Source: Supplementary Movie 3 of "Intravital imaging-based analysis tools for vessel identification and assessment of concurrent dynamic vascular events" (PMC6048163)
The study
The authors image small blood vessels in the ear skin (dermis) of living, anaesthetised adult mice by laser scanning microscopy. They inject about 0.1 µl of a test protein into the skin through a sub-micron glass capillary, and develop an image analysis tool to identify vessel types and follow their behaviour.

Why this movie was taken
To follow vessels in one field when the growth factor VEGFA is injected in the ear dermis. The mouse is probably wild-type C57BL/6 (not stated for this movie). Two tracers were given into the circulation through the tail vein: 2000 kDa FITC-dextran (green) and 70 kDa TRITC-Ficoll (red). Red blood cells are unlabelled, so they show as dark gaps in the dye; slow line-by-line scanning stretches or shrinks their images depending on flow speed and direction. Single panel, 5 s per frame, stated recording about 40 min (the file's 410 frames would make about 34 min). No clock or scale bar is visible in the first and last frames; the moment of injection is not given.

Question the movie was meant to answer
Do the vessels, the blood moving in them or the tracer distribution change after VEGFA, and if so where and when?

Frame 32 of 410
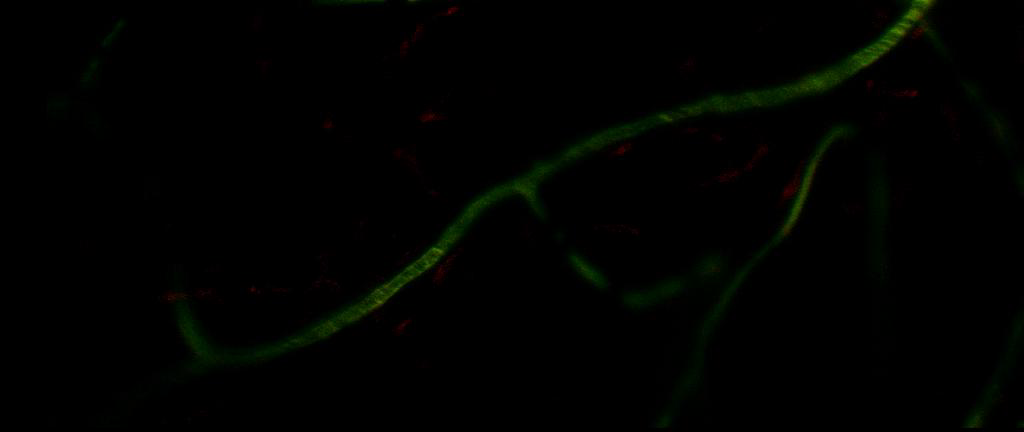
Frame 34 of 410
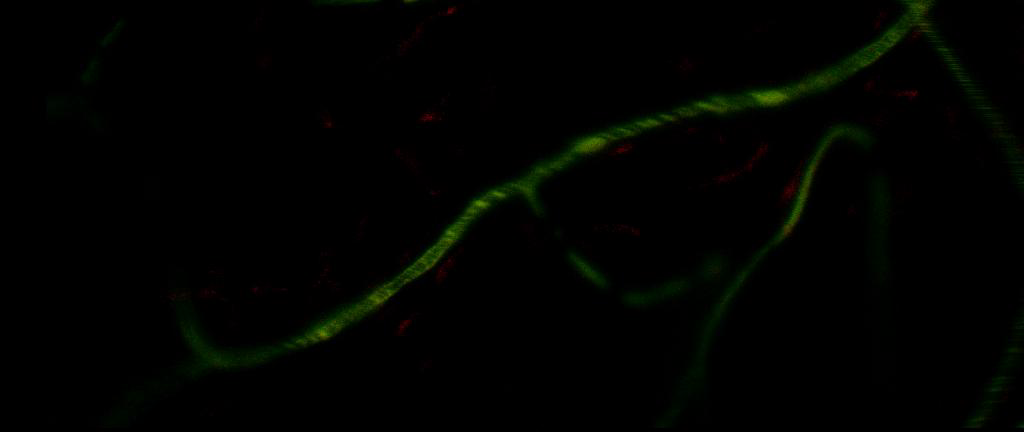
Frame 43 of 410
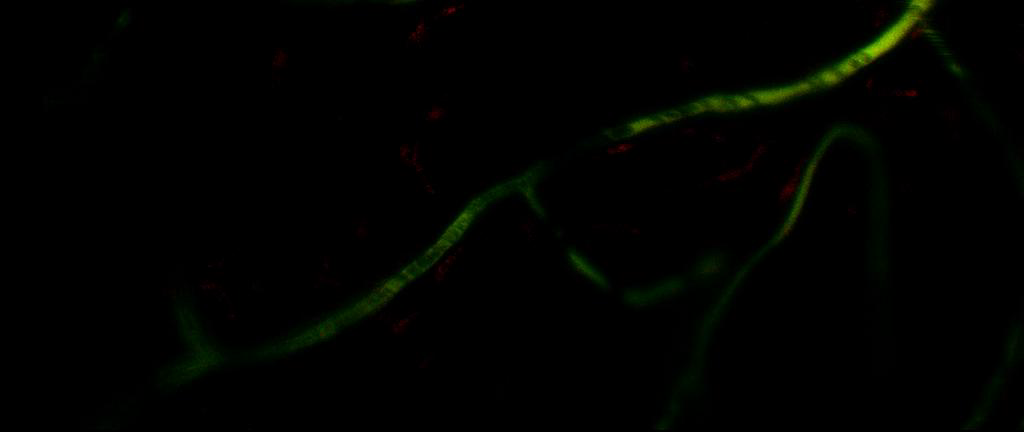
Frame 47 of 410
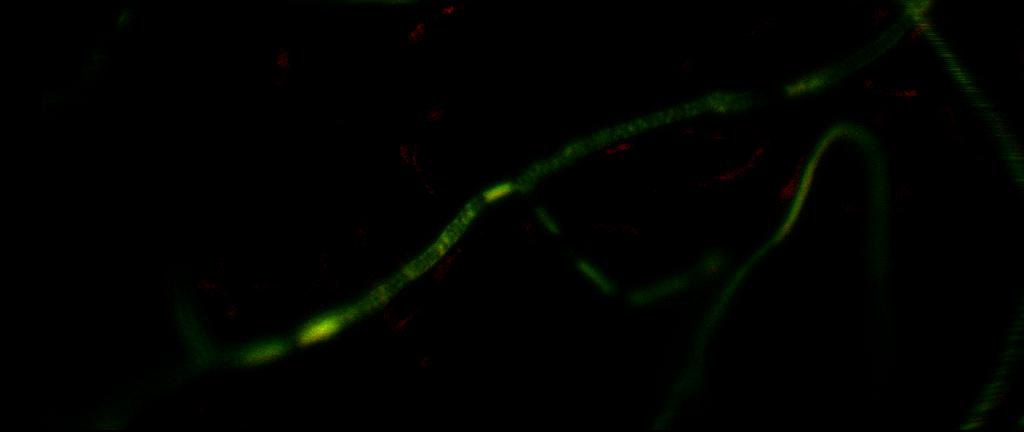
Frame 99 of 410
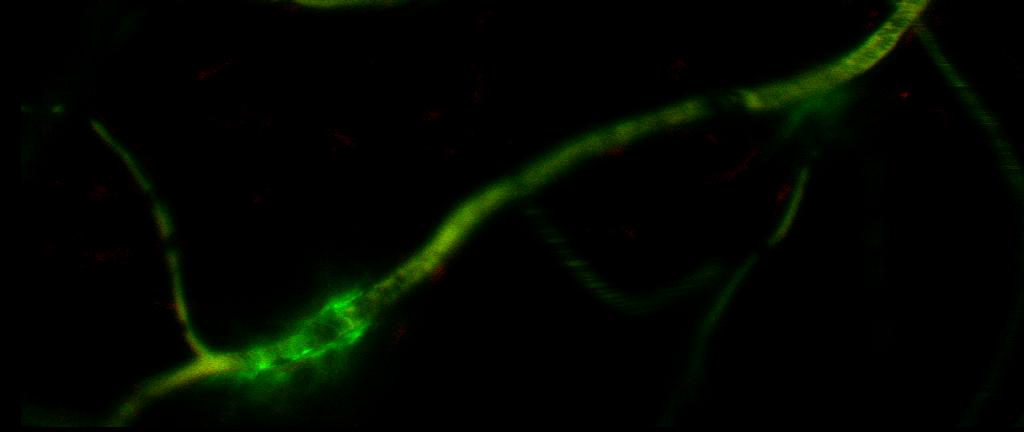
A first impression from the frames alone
The first leak opens at a spot already marked by a narrow gap in the slow plasma column. Seen: during the near-stall a narrow dark gap interrupts the plasma (clear at frame 59), and the first dextran patch, visible from frame 66, appears on the wall at nearly the same place. The leak begins as flow restarts. Inference: an attached leukocyte, a pericyte constriction or a bulging endothelial cell could predispose this site, with returning pressure opening weakened junctions. This would make leak location depend on a pre-existing wall feature, not only on VEGFA dose.

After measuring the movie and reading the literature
Stuck body marks where first leak opens
In one mouse ear vessel given VEGFA, two of the first three leaks opened where a dark body had been stuck or creeping in the vessel, but the third leak had no such body, none of six leaks in another movie had one, and bodies that stayed longer caused no clear leak.

What speaks against the claim comes first. Of three early leaks in this vessel, one has no gap. Of six leak positions in Movie 1, none has one, though fast flow could hide brief arrests. During the stall, persistent dips also occur at several places that did not leak early, and bodies that sat on the wall for 20 minutes later brought no new leak clearly above background. No cell is labelled, so cause and identity are untested.

The first reader's observation still holds. While blood nearly stops (frames 44-65), a dark band appears across the lumen near the bend. It stays at s=76-85 in frames 52-69 while a bright plasma plug slides about 150 px away, so it is not part of the moving column. It is clear to about frame 72 under restored flow and weak after that. It was not persistent before the stall, though single frames show nearby dips.

The first leak appears on the upper wall, tentatively in frame 65 and clearly in frame 66, 3-8 px from the band in a vessel about 18 px wide. Flow returns in frame 66, so the order of restart and leak cannot be told.

A second, creeping body marks the path where another leak opens at frames 88-89, 40 s after the body was last seen. Two of three matches have a chance probability of 0.02 to 0.08, depending on tolerance and on how wide the second track is taken (a check and arithmetic on it). This test was made after seeing the data.

A lodged leukocyte fits the body best; a swollen endothelial cell is open; a fixed constriction is unlikely because the site was not narrow before. The reader's pre-existing wall feature is not supported. The pressure idea fits the first leak only, since the other two open well after restart. The best account of the match is a shared cause: slow flow lodges cells while VEGFA opens the wall at its usual lag.

In the passages searched and Figs 4 and 5, the paper describes leakage points without linking them to cells in the lumen. The nearest paper, PMC5976979, already shows neutrophils beside a focal leak under fMLP; PMC4737874 says leak and adhesion sites often differ. What is new is one site where a body was stuck about 75 s before VEGFA leak began. It needs labelled cells and many leaks.

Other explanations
1. Arrested cell, or the endothelium that catches it, raises local leak risk (about 20%). For: 2 of 3, p 0.02-0.08. Against: the counts listed above.
2. Returning pressure opens a weakened site (about 8%). For: leak A and restart within 1 frame. Against: tentative signal already at f65; leak B about 23 frames and leak C about 6-12 frames after restart.
3. Pericyte constriction or fixed fold (about 6%). For: shallow waist at s=87-92 in frames 66-80. Against: width 17-18.5 px at s=85-90 in frames 1-36 against a median of 15.
4. Bulging endothelial cell (about 6%). For: wall-fixed and appears late. Against: B creeps; no label to decide.
5. Imaging artefact (under 5%). Against: the plug passes a fixed band after registration. A shift at frames 80-81 may explain why gap B vanishes.
The percentages for the link (60, 20, 8, 6, 6) are judgements, not measurements.

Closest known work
PMC5976979 (opened), nearest: dextran leaks locally and repeatedly at one point in fMLP-treated cremaster venules, with neutrophils near it, mostly outside the wall. Left as new: a body stuck in the lumen about 75 s before the first VEGFA leak in skin, at one site.
PMC4737874 (opened): cites several studies where leak sites differ from leukocyte adhesion sites; against a causal reading.
PMC9827561 (opened): preset endothelial hotspots for leukocyte exit limit leakage in culture; the opposite effect.
PMC8499692 (listing only): neutrophil-derived heparin binding protein triggers leakage in burns.
PMC6048163 (source, opened): leak points, no luminal cells.

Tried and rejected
Gap as part of the moving red-cell train: rejected. Plasma glare as the leak: glow exists in f58-63, but the f65-66 rise continues as the lumen dims from 181 to 97. Narrowing before the stall: none. Every leak at a gap: fails at leak C and in 6 of 6 Movie 1 positions. Every gap leaks: fails at stall-time dips and late bodies. First texture-shift script crashed, rerun in a check. Pixel size was not recovered.

